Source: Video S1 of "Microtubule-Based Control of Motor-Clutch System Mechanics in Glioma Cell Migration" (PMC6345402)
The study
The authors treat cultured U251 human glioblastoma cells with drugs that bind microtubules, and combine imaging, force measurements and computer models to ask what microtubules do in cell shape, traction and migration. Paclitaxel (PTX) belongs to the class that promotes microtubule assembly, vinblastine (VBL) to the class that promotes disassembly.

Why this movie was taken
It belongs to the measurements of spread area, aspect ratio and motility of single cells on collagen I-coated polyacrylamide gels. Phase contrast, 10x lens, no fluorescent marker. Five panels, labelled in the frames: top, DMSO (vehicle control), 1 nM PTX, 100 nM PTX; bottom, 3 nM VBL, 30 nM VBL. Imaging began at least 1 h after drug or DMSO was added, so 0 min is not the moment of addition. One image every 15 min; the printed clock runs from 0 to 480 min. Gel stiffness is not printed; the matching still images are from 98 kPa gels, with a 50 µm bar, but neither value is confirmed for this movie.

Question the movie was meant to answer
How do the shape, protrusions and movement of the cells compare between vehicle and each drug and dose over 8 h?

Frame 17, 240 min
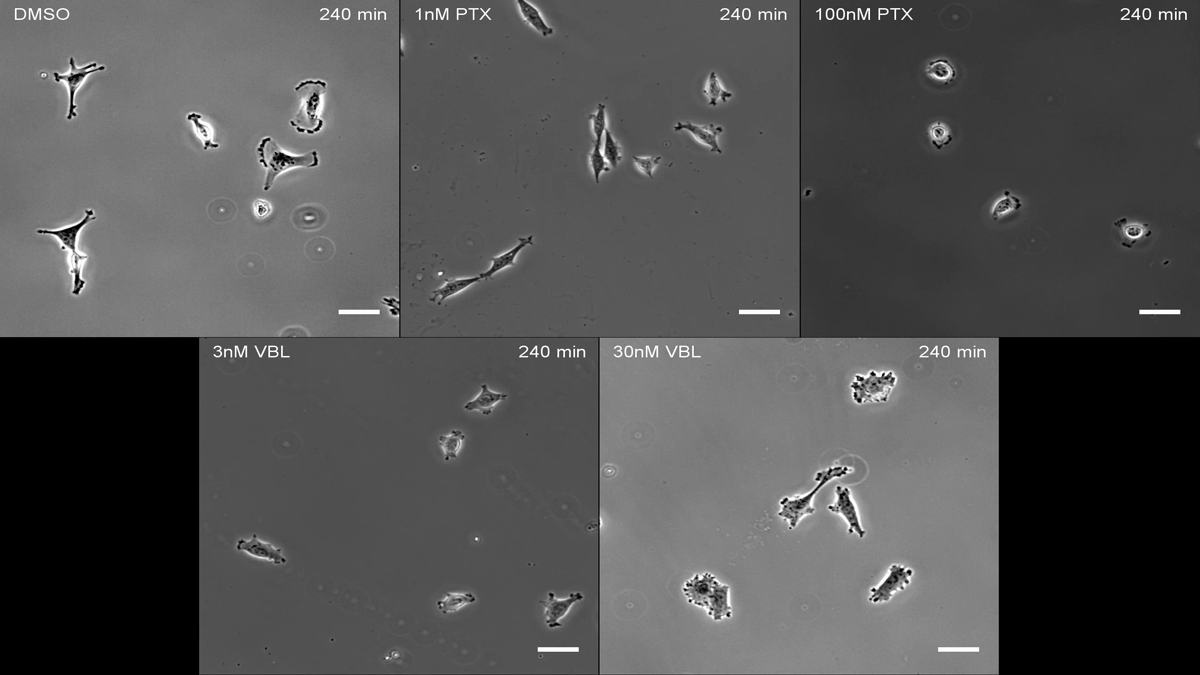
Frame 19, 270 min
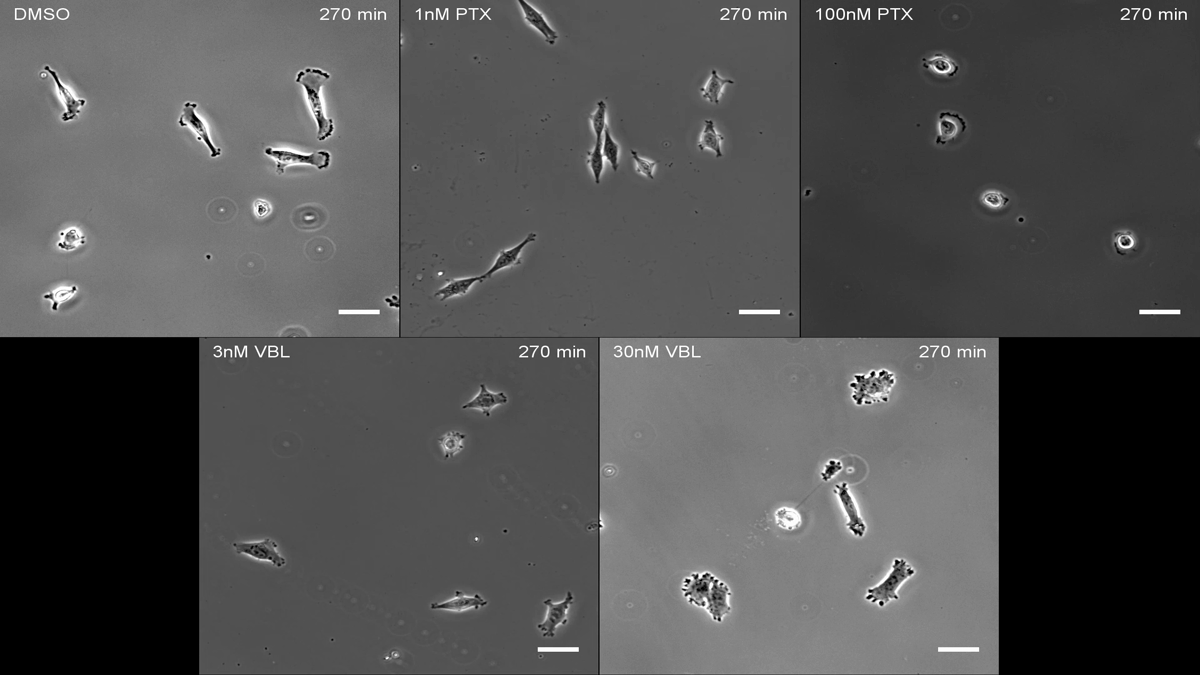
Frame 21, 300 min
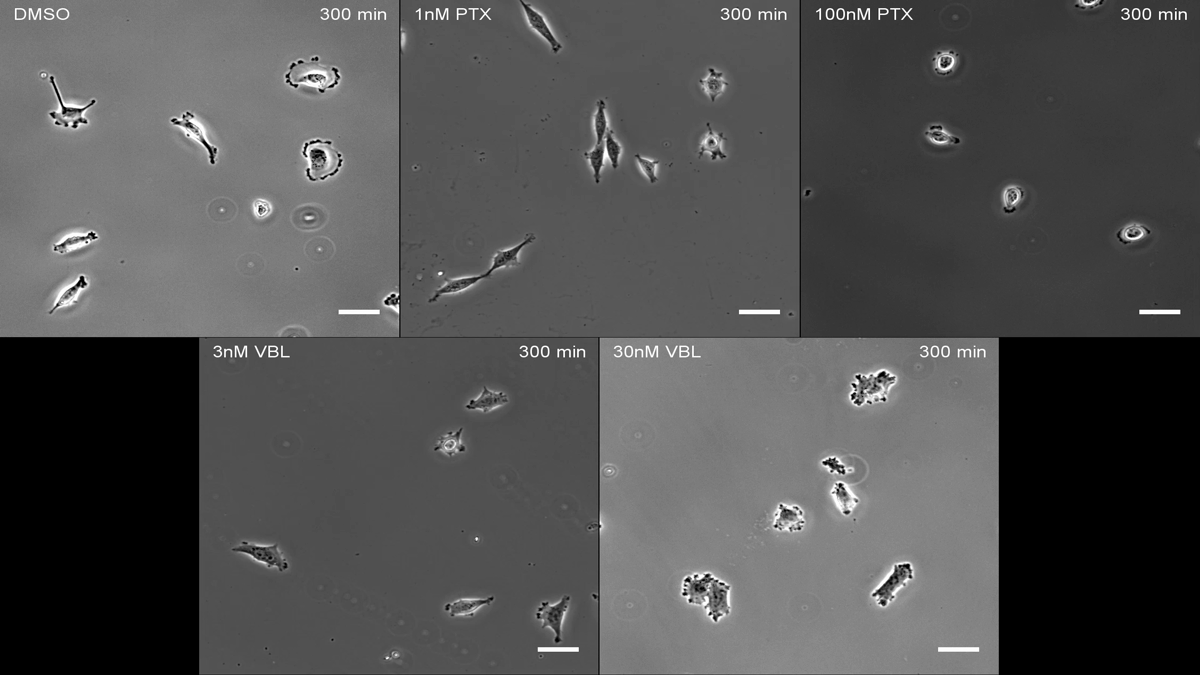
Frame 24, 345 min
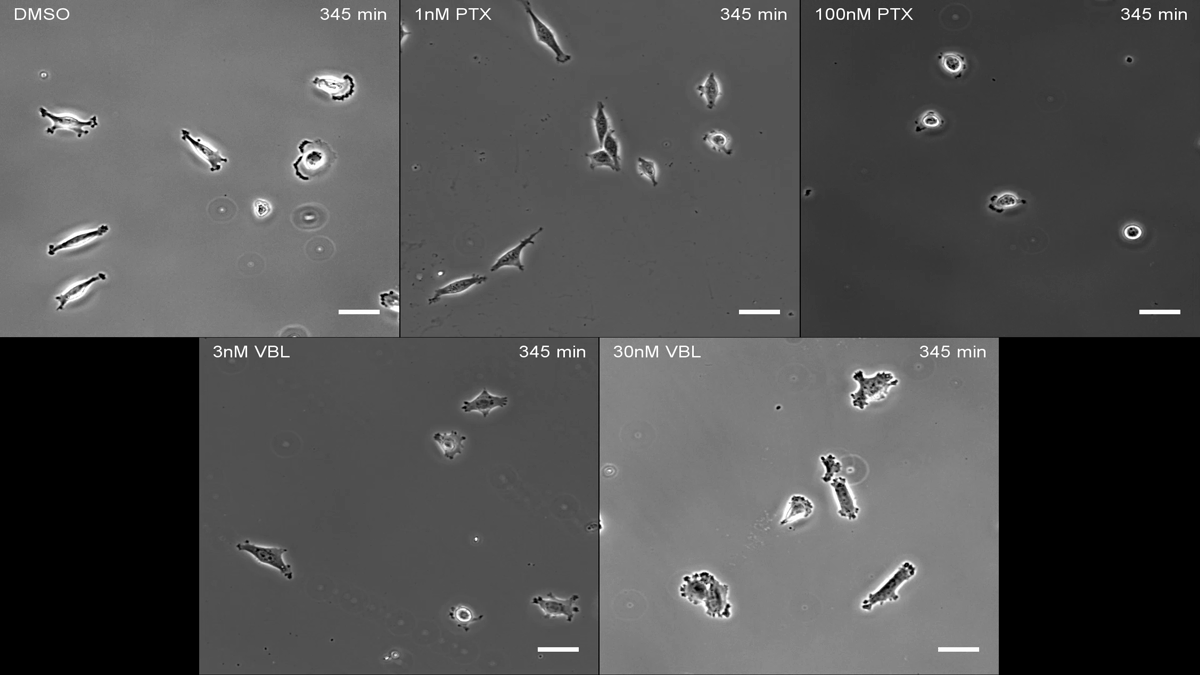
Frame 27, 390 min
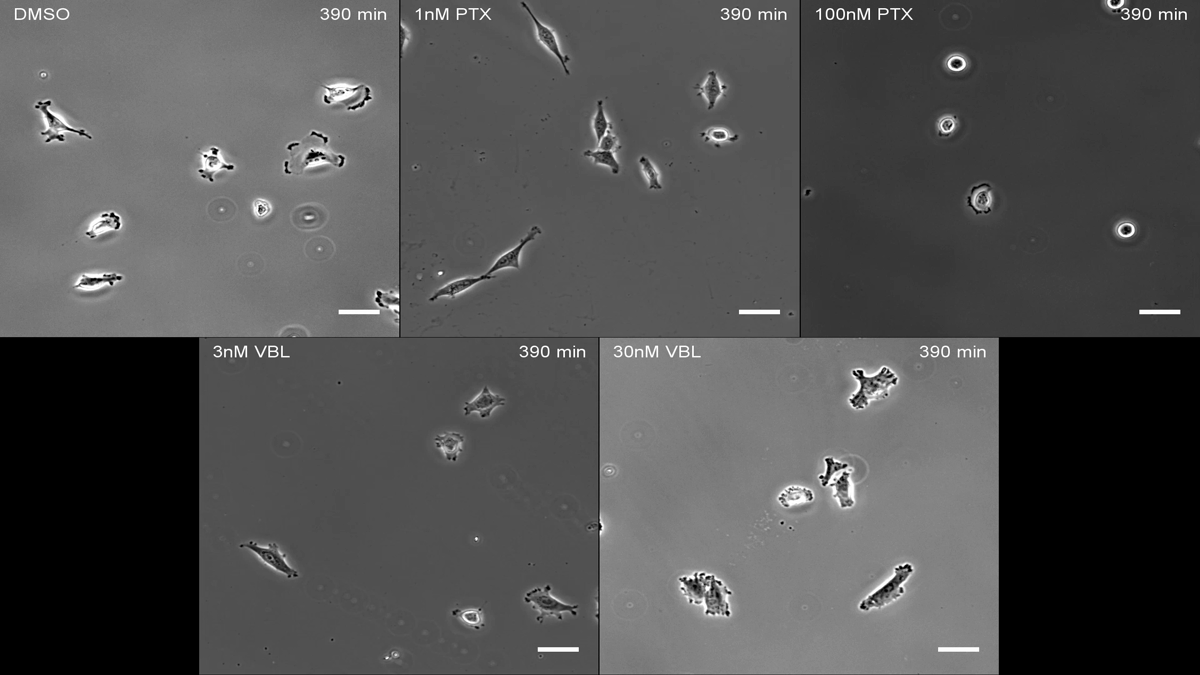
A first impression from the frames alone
A cell tears at its neck and the abandoned piece keeps reshaping its edge for hours. Seen: the neck thins by 240 min. By 255 min the body has recoiled, leaving a small ruffled piece on a thread. The piece keeps changing its rim projections until about 435 min, when it stops being separately traceable. The parent body rounds without dividing, then respreads as a fan and moves. Known: microtubule loss can release GEF-H1 and raise RhoA-driven contractility, and cell fragments without a nucleus can run actin protrusion on their own. Inference: contractile load exceeded neck strength before adhesions released, splitting one polarity system into two active units. The drug-free parent and fragment states were not compared, and this is one event.

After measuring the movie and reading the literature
Drug-treated tumour cell leaves an active piece behind
One of five glioma cell outlines under 30 nM vinblastine came apart at a thinning neck, and the small piece left behind kept changing its outline for about two and a half hours; whether the drug caused this is untested.

The event is real but single: one of five starting outlines in the 30 nM vinblastine panel, against none of about twenty in the other four panels. With those numbers the drug cannot be blamed (p = 0.20), and no break occurs at 3 nM vinblastine. The paper's other movies are too short or simulated.

What is seen: a cell spreads with two active ends. Its neck narrows, with some fluctuation, from about 9 pixels at 105 min to 2 pixels, about 2.5 µm, at 240 min, while the cell lengthens to about 100 µm. By 255 min the body has recoiled. A straight thread to the small piece fades by 285 min and is not distinct from 300 min. The body is rounded at 270-285 min, respreads without dividing and shifts about 34 µm by 450 min.

The piece covers about 200-360 µm², a third to a half of its neighbour. Its outline changes in every 15 min frame, including 300-330 min, when no distinct thread remains and the neighbour has not touched it. It can be outlined to about 405 min, with remnants to 435 min; then the neighbour occupies its position.

What is inferred: that the piece has no nucleus. It is small and shows no thick body, but its width and darkness overlap with those of intact cells. The end beyond the neck measured up to 41% of the cell before the break, larger than the 18% seen just after it, and another object in the panel resolves into two bodies. A second cell remains possible at about one in five.

What is untested: force, GEF-H1, and independent polarity. The authors report higher traction with vinca-site drugs, which is compatible. But published dendritic cells lacking Lfc, the same exchange factor, or with microtubules lost and ROCK inhibited, also rupture, so poor coordination of retraction may matter more than excess force.

The paper does not report the tear. Fig. 2A shows this cell with its neck at about 210 min as an example shape, which fixes the gel at 98 kPa and the bar at 50 µm; Fig. S3 shows no tearing. Rupture into motile pieces after microtubule loss is known in dendritic cells, and GEF-H1-linked fragmentation in adherent cells. What is left is one example in a glioma cell under vinblastine, and an open question about whether the neighbour absorbed, fused with or simply overran the piece.

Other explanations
1. Parting of two cells (late division or overlap). FOR: the starting outline is larger than its neighbour (553 vs 274 px); the lower-left object in the same panel resolves into two bodies; DMSO daughters part with a thread; the minor end was up to 41% of the cell before the break. AGAINST: that end grew as an extension from about 45-90 min, not as a rounded body, and the piece shows no thick body. About 0.2.
2. Ordinary tail loss unrelated to drug. FOR: one event, p = 0.20 for its panel; no break at 3 nM VBL. AGAINST: long DMSO tails at 165-195 and 285-345 min appear to retract whole. About 0.4 as to cause.
3. Mitotic rounding. AGAINST: no daughters form. Below 0.05.
4. Piece moved passively or dying and blebbing. AGAINST passive: changes at 300-330 min without thread or contact. Blebbing versus actin-driven protrusion cannot be told apart at 15 min and 1.25 µm/px. Passive below 0.1; bleb-like activity open.
5. Splice or imaging artefact. AGAINST: neighbouring cells and fixed ring are continuous. Below 0.02.

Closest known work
PMC7265309 (opened by passages), nearest: nocodazole-treated dendritic cells with competing protrusions 'ruptured into motile pieces'; Lfc (GEF-H1)-null cells fragment into migratory cytoplasts in more than 25%. Same: microtubule loss, competing ends, rupture, active pieces. Differs: chemotaxing amoeboid cells in gels or branching channels, no loss of coherence in straight channels; rupture also without Lfc or with nocodazole plus ROCK inhibitor, which speaks against excess RhoA force as the only cause.
PMC7842913 (opened by passages): BepC frees GEF-H1 from microtubules, activates RhoA/ROCK, stabilises adhesions and fragments migrating adherent cells. Differs: bacterial effector; later activity of fragments not described in passages read.
Abstract only: PMC4552846 (cut anucleate fragments bleb), PMC2808253 (nocodazole T cells), PMC12341899 (enucleated cells migrate).
Left as new: one example in a glioma cell under vinblastine on a flat gel. No such case came up in the searches, which cover titles and abstracts of open papers only.

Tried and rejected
Whole-panel segmentation failed on bright rounded bodies, so parent areas before and after are not compared. Size and darkness as nuclear tests overlap with intact cells. Speck overlap failed as an early static control. Repeats sought in the other 30 nM VBL cells: the lower-right cell forms a neck at 420-480 min without breaking; the upper cell narrows from about 330 min but stays whole; the lower-left object looks like a pair of cells. One event is too few for a rate comparison.

